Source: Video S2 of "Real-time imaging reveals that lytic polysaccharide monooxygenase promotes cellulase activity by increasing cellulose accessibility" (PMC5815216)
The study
The authors use high-speed atomic force microscopy (AFM) in liquid, with enzyme assays, to study how TrAA9A, a lytic polysaccharide monooxygenase (a copper enzyme that cuts polysaccharide chains by oxidation) from the fungus Trichoderma reesei, and a cellulase interact with bacterial microcrystalline cellulose (BMCC) from Gluconacetobacter xylinus.

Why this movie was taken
It is one of several recordings of cellulose with TrAA9A alone, without cellulase. There are no cells and no fluorescent label. The sample is never-dried BMCC, which forms ribbons, on a poly-lysine-coated glass slide at room temperature. Single panel, AFM height channel: dark brown is low, white is high, colour bar -15.0 to 20.5 nm. From its structure, one TrAA9A molecule is predicted to be about 6 nm across. Recorded at 128 x 42 pixels, 17 Hz scan (line) rate, about 10 min in total according to the caption; no clock is printed and the exact frame interval is not stated. Scale bar 80 nm.

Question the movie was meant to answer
How do TrAA9A molecules behave on the surface of cellulose over time?

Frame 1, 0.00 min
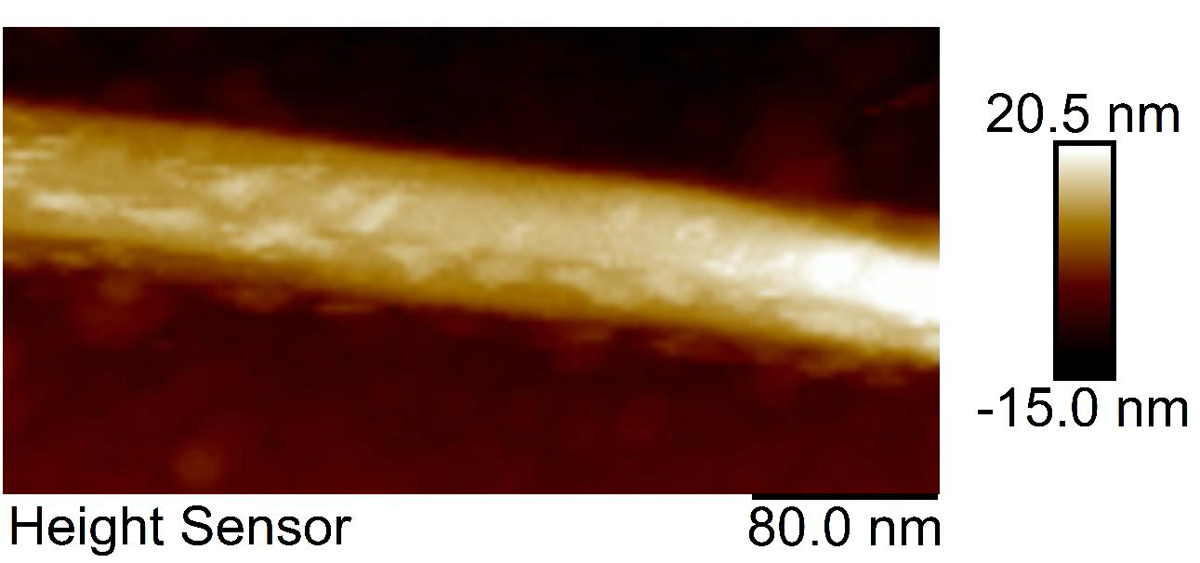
This is a two-part system of cellulose and enzyme. The *G. xylinus* ribbon, a bundle of crystalline microfibrils made of parallel glucan chains, is the substrate. TrAA9A is the enzyme: in LPMOs generally, a flat copper-bearing face sits on the crystal surface, and the reduced copper, with an oxygen co-substrate, breaks a glycosidic bond without pulling the chain out. TrAA9A also carries a cellulose-binding module on a linker, which should help hold it down. With no cellulase present, the movie tests whether the enzyme stays put, moves, exchanges with solution or alters the ribbon.

At the start the ribbon is intact and continuous, about 60 nm wide, and rises toward one end, where it probably twists or thickens. Its surface already bears small raised patches, dense along the crest and one flank, while the opposite flank is smoother. These are probably adsorbed TrAA9A, perhaps favouring one crystal face, though native microfibril relief could look similar. Most patches span 10–30 nm, more than one 6 nm molecule, which suggests clusters or tip broadening. Some are streaked along the scan lines, as expected if molecules move during scanning, but tip drag would do the same. One frame cannot show binding, movement or cleavage.

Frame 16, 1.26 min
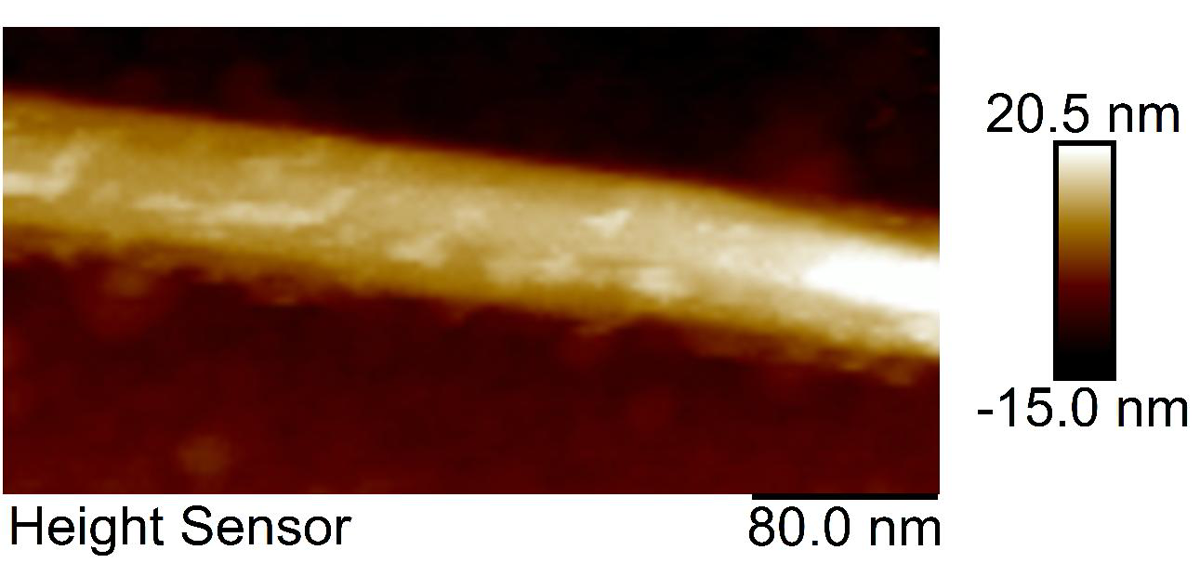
The adsorbed material on the ribbon is mobile, and the cellulose beneath it is not. Within 10–15 s the patches change outline, join and separate: near the lower end of the ribbon, several line up into an oblique chain by about 0.4 min, break into separate clumps, and are replaced by a long streak along the crest by 1.26 min. The ribbon's edges and the deposits on the slide beside it barely change, so drift cannot explain this. Native microfibril relief, which I left open earlier, is now an unlikely source of the changing patches.

They are probably clusters of TrAA9A held weakly enough to slide, or to detach and be replaced from solution; these frames cannot separate the two, and the tip may push molecules too. No patch shows sustained travel in one direction. The crest and one flank stay populated while the other stays mostly smooth, consistent with a preferred crystal face. The ribbon shows no clear thinning or splitting, though single chain cuts would be invisible here.

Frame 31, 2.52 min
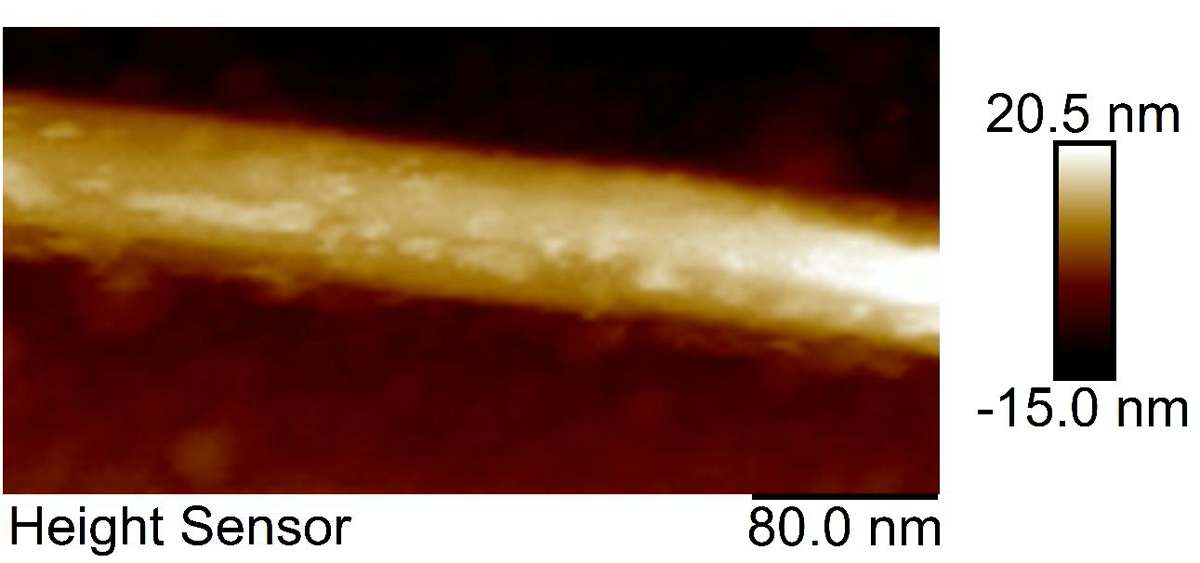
The adsorbed layer now shows two behaviours: some sites hold material for over a minute while others keep rearranging. The long crest streak near the ribbon's lower end stays in place throughout, roughly 80 nm long, though its outline shifts from frame to frame. In the first half minute this site stood on average only about 0.5 nm above the crest beside it, and it now stands about 2.5–3 nm above it. The streak therefore built up during the movie and is not mainly a fixed microfibril ridge. It is probably a row of TrAA9A held along a favourable line, with molecules swapping within it.

Beside it, the oblique cluster at the lower end keeps its position until about 2.1 min, then breaks up by 2.35 min, leaving smaller remnants. Along the middle of the ribbon, clumps keep merging and splitting, ending as a row of small spots, some near single-molecule size. A small patch on the smoother flank at 2.52 min shows that this face is not strictly excluded.

Sliding, exchange with solution and tip disturbance remain indistinguishable. The ribbon itself shows no clear thinning or fraying.

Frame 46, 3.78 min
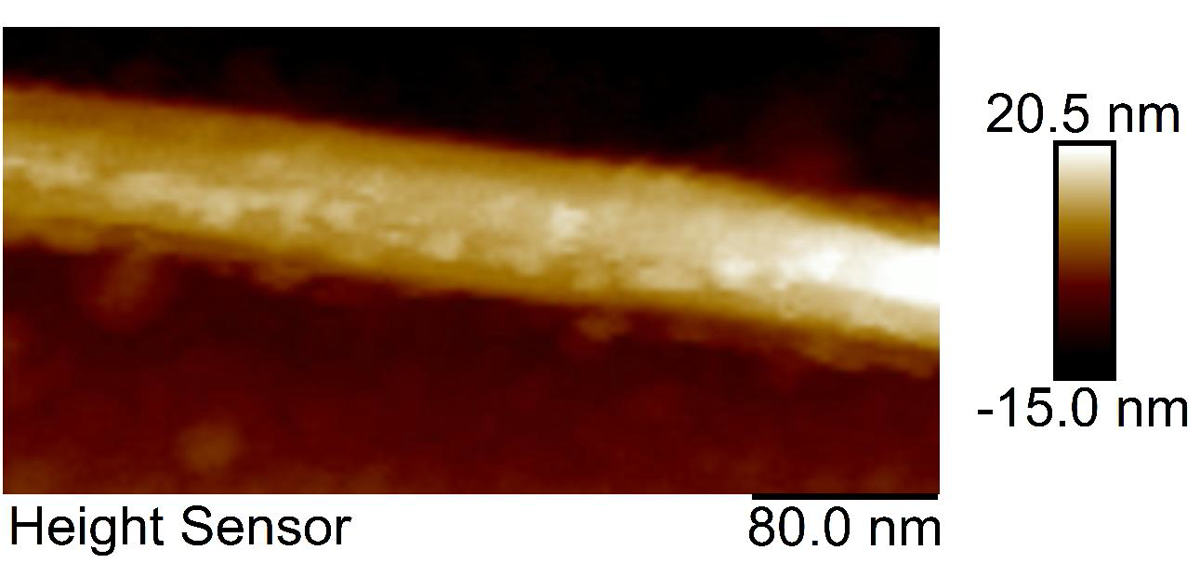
TrAA9A is still probably rearranging around a few favoured sites rather than spreading evenly over the cellulose. The long crest streak near the ribbon's lower end has held its place for about 2.5 min, yet it joins neighbouring clumps toward mid-ribbon by 3.19–3.53 min and looks lumpier at 3.78 min. That fits molecules collecting and swapping along one line. Near the raised end, a clump on the crest becomes distinct from about 3.5 min and keeps its position to within roughly 5–10 nm, so a second holding site is filling.

Elsewhere the layer turns over faster. The row of small mid-ribbon spots is gone by 3.19 min. A compact clump about 15 nm across sits on the mid-ribbon crest at 3.78 min but was absent one frame earlier, so it arrived from solution or gathered from neighbours within seconds. On the smoother flank, small spots come and go near the lower end until about 3.36 min, so molecules may reach that face but leave quickly. The preference may therefore lie in how long they stay, not in where they land.

Tip disturbance remains possible, and the ribbon shows no clear thinning or splitting.

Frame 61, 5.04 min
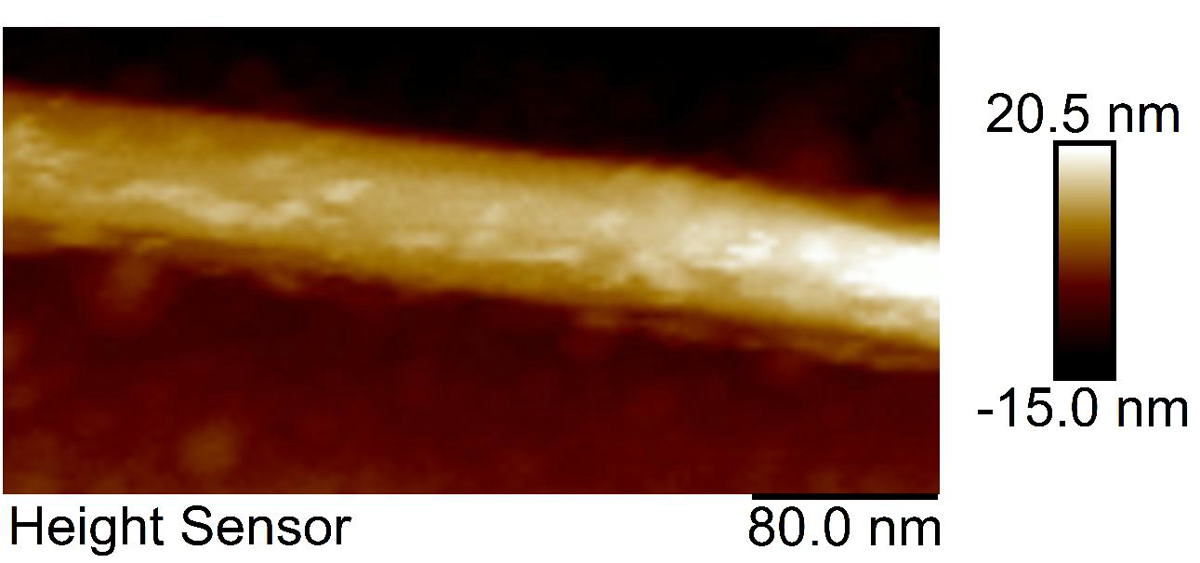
TrAA9A, if it forms these patches, is still reshuffling locally on a stable ribbon, and one cluster now spreads away from the crest. At the ribbon's lower end, material that lay along the crest at 3.78–4.03 min gathers into a clump by 4.20 min. By 4.37–4.62 min it sits about 20 nm closer to the smoother flank, then breaks into smaller pieces by 5.04 min. The neighbouring crest streak and the ribbon edges hold still, so drift is not the cause. The cluster may have slid sideways, or molecules may have left the crest while others bound beside it. In *Neurospora* LPMOs on cellulose nanocrystals, bound molecules stayed put until they detached, about 1 min on average for one of them (PMC5638905), which favours exchange but does not settle it for TrAA9A. Because material stays there for about 40 s, my suggestion that molecules leave this flank quickly does not hold everywhere.

The crest streak persists, narrowing and reforming as though molecules swap within one favoured row. The compact mid-ribbon clump of 3.78 min is gone in the next frame, so it lasted only seconds. The crest clump near the raised end, by contrast, stays within about 10 nm of its place throughout and is most prominent near 4.5 min. Residence on one ribbon thus ranges from seconds to more than a minute. The cellulose shows no clear thinning or splitting.

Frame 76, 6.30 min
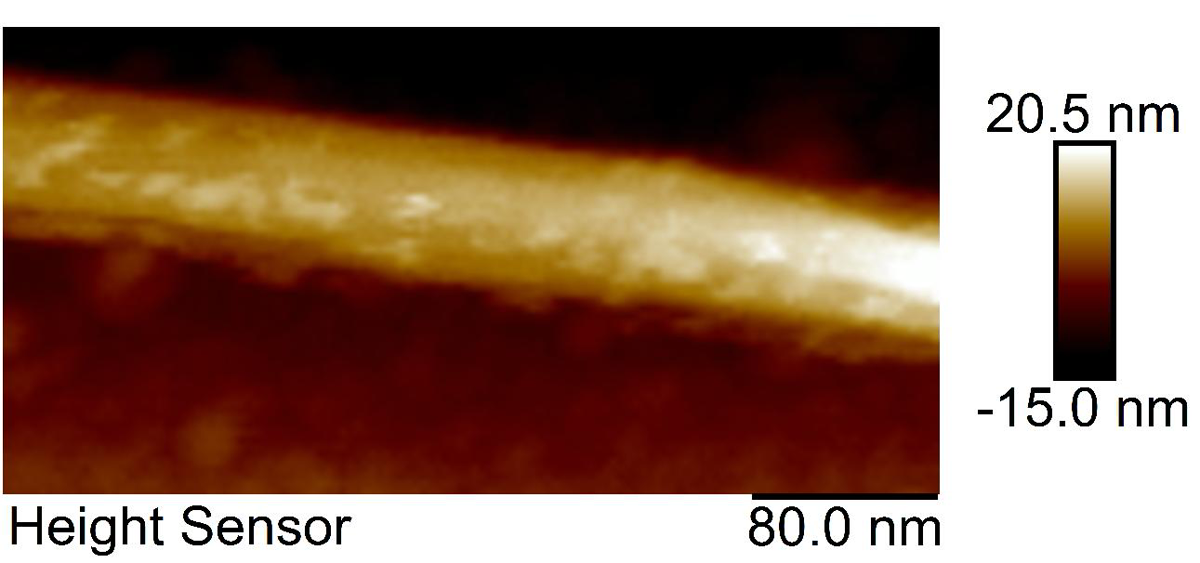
TrAA9A, if it makes up these patches, now rearranges even at the site that looked most stable. The crest streak near the ribbon's lower end is nearly continuous until 5.46 min, splits into separate clumps by 5.71 min, partly rejoins by 6.05 min and is a lumpy row at 6.30 min. The site is favoured, but its raised material is mostly mobile. The crest clump near the raised end likewise fades around 5.9–6.05 min and is compact again in nearly the same place by 6.30 min.

At the lower end, the scattered remnants gather into a compact clump by 5.88 min. It stretches into an oblique patch by 6.05 min and, perhaps by joining a neighbour, a line about 40 nm long by 6.30 min. It lies obliquely across the ribbon axis, so the molecules are not simply following the glucan chains; a surface step or tip pushing could align them. At mid-ribbon, a small spot is present at 5.97–6.13 min, and by 6.30 min a larger compact clump stands about 10 nm nearer the crest. That clump may be the spot grown and shifted, or a new arrival from solution.

The ribbon remains intact, with no clear thinning or splitting.

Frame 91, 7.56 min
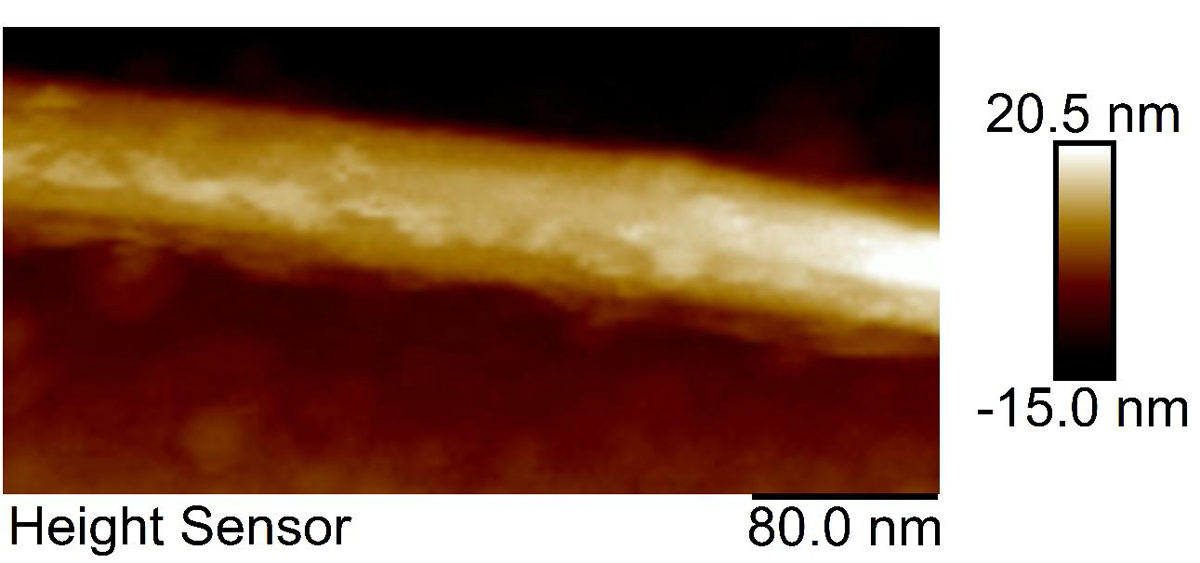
The clearest shift of a single cluster yet appears near the raised end. A compact clump of probable TrAA9A, about 15 nm across, moves some 24 nm along the crest toward the lower end between 6.30 and 7.23 min, about 0.4 nm per second. It then shifts about 10 nm toward the smoother flank by 7.48 min. At 6.89–7.06 min it breaks into streaks along the scan lines, so its molecules were moving during scanning and the tip may have helped push them. Gradual loss at one side and gain at the other could also look like this. A mid-ribbon clump appears about 15–20 nm nearer the lower end within one frame after 6.30 min and disperses by 6.72 min.

Near the lower end, the oblique line of 6.30 min shortens into a clump by 6.55 min, smears into faint streaks by 6.72 min and has largely faded by 6.89 min, as a band builds along the crest beside it. That band joins the long crest streak by 7.39 min, then divides into clumps by 7.56 min. The joined row tilts with the ribbon rather than the scan lines, which argues against tip drag alone. The long streak itself, lumpy at 6.30 min, refills by 6.55–6.72 min, supporting a favoured site with mobile occupants. A patch near the smoother flank's outer edge from about 7.1 min again shows that face can hold material. The cellulose shows no clear thinning or splitting.

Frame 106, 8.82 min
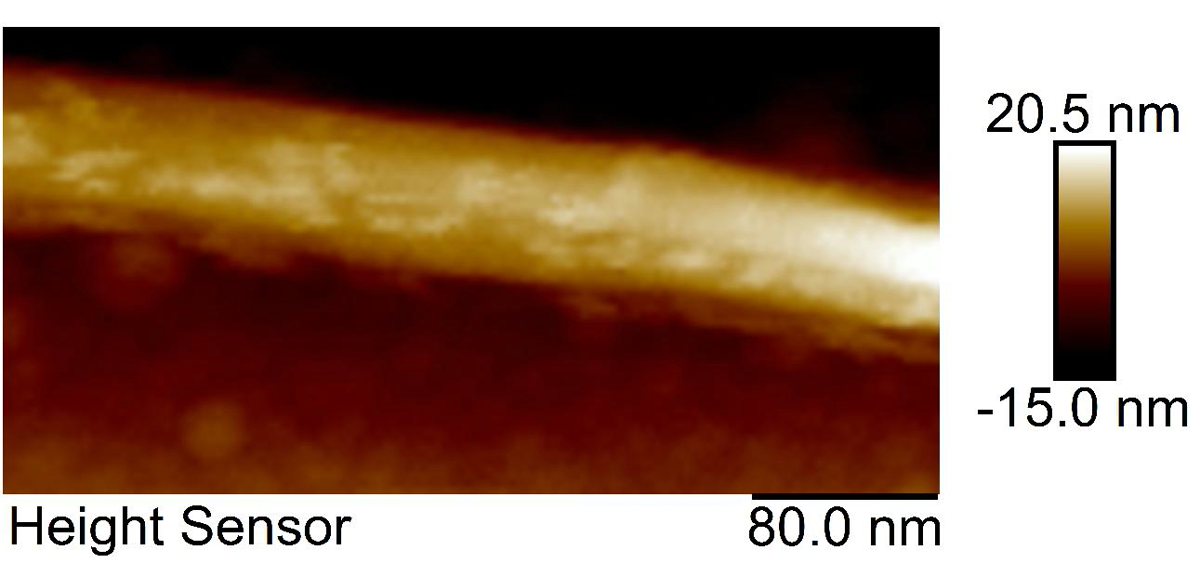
TrAA9A, if it forms these patches, empties and refills a mid-ribbon site within seconds. An irregular clump there at 7.98 min stretches into an oblique patch by 8.24 min, gives way to a few faint specks by 8.40 min, and is replaced by new clumps by 8.57 min. Molecules may detach and rebind, or slide away and regather, and the tip could be scattering them. The spot is evidently favoured even though its occupants are not fixed. Toward the raised end, the clump that had wandered along the crest now stays within about 5 nm until 8.15 min, then is lost by 8.24 min.

A new feature forms on the smoother flank where the ribbon begins to rise: from about 8.7 min an oblique ridge stands roughly 1 nm higher than this spot did before, with a smooth patch beyond it. It could be a row of adsorbed enzyme or a small shift of the microfibrils themselves; height alone cannot tell. The long crest streak persists and broadens toward the smoother flank by 8.82 min. Near the lower end, the outer-flank patch fades around 8.24 min, then regrows and extends inward, so the preference for the crest is only partial.

The ribbon's edges move only about as far as the slide deposits do, so I see no flexing, thinning or splitting.

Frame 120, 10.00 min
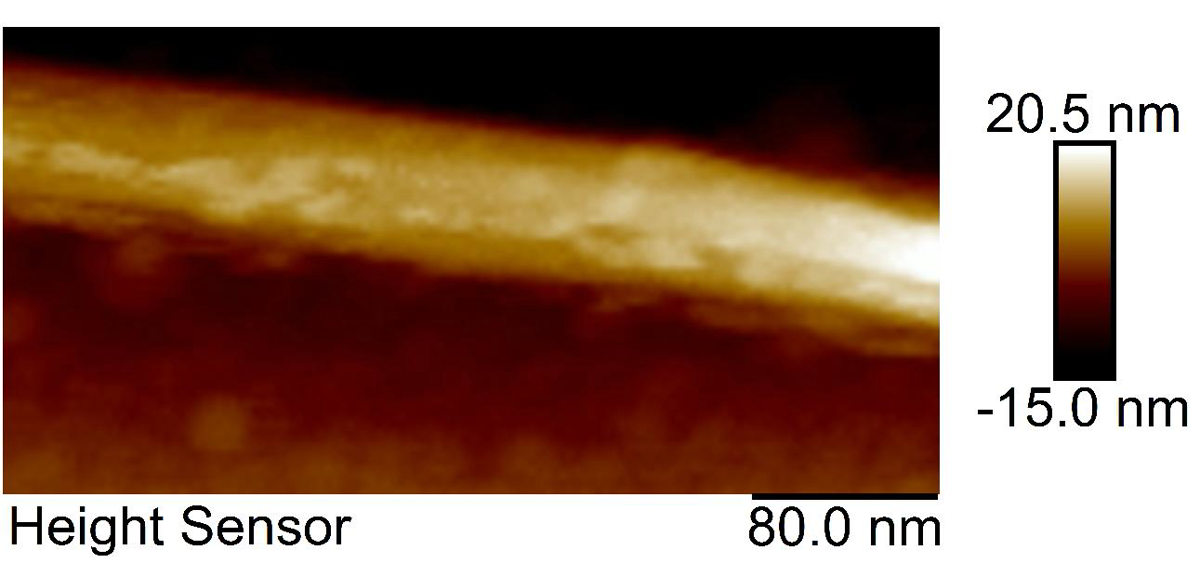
TrAA9A, if it forms these patches, ends the movie still reorganising around the same favoured sites. The broadened crest streak near the ribbon's lower end separates into clumps by 9.24 min, flares toward the smoother flank by 9.58 min, then spreads along the crest again. At the lower end, scattered material gathers into a short row that nearly joins it by 10.00 min. The outer-flank patch shrinks by 9.24 min and is largely gone by 9.58 min, so that face again loses its material while the crest keeps its own. Mid-ribbon clumps keep changing and end as small specks. The oblique ridge near the raised end outlasts them, weakening around 9.66–9.83 min and recovering by 10.00 min, which suggests slower exchange there or a feature of the cellulose.

Over ten minutes, then, sites persist while their occupants shift, by exchange or short slides, with some tip disturbance. One clump moved about 24 nm along the crest at roughly 0.4 nm per second, but the layer as a whole shows no one-way travel. Cel7A, a processive cellulase, averages 3.2 nm per second while it runs (PMC8390518). The ribbon stays unsplit; because single cuts are invisible and the reductant is unstated, that does not show the enzyme was inactive.

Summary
TrAA9A is a copper oxidase that, in LPMOs generally, binds by a flat face to crystalline cellulose and cuts chains in place; its binding module probably helps hold it. Here the substrate is a ribbon about 60 nm wide, already carrying raised patches at 0.00 min. These are probably clusters of adsorbed TrAA9A, though they are unlabelled.

The patches changed throughout, mainly along the crest and one flank, where height fluctuated about twice as much as on the smoother flank. A crest streak grew from about 0.5 to 2.5–3 nm above its surroundings by roughly 1.3 min, split by 5.71 min and refilled by 6.55–6.72 min. A crest clump near the raised end held from about 3.5 min, faded briefly near 6 min, then shifted about 24 nm along the crest between 6.30 and 7.23 min and vanished by 8.24 min. A mid-ribbon site emptied and refilled between 7.98 and 8.57 min. An oblique ridge formed on the smoother flank from about 8.7 min.

Ribbon and slide deposits drifted together, by about 16 nm for the deposits; the patches rearranged relative to both. The crest's apparent 2 nm drop matches a growing tilt of the image, so the cellulose showed no clear thinning or splitting.

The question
The movie answers this partly. The adsorbed material stays on the cellulose throughout but keeps rearranging around favoured sites. With drift removed, the crest pattern loses nearly half its frame-to-frame similarity within 1–1.5 min, and only a small remainder persists for minutes, so most of it is mobile. The layer as a whole does not travel one way, though one clump did move along the crest. The frames at 3.78–3.87, 6.30–7.23 and 7.98–8.57 min show the range best: a clump lasting one frame, a moving clump, and a site refilling.

It does not show whether molecules slide, exchange with solution or are pushed by the tip. Related *Neurospora* LPMOs stayed immobile until they detached (PMC5638905), which favours exchange. Nor does it prove the patches are TrAA9A, since no bare ribbon is shown, although the streak's growth argues against fixed relief there. Cleavage cannot be judged. The times follow the caption's ten minutes; if every scan was kept, the stated line rate would give about 5–7.5 min in all, so intervals may be shorter and speeds higher than stated.

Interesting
1. Material favours the crest and one flank. The enzyme may prefer a hydrophobic face, as suggested for *Neurospora* LPMOs (PMC5638905). Moderate confidence in the pattern, low in the cause: the smoother flank was sometimes occupied, and scanning geometry may contribute. Test by imaging the same ribbon before and after adding enzyme, then with TrAA9A lacking its binding module.

2. Sites refill after emptying, and occupants stay from seconds to minutes. Steps, chain ends or oxidised spots could retain molecules. Moderate confidence that the sites recur, low in the cause. Test by comparing active enzyme with copper-free enzyme, with and without reductant, and by varying tip force and scan direction. Single-molecule fluorescence would separate sliding from exchange without a tip.

3. Most patches span 10–30 nm, against 6 nm for one molecule, and one about 15 nm across moved as a unit. TrAA9A may cluster on cellulose, or the tip may blur neighbours and push them. Low confidence. Test with dilution series, sharper tips and photobleaching step counts of labelled enzyme.

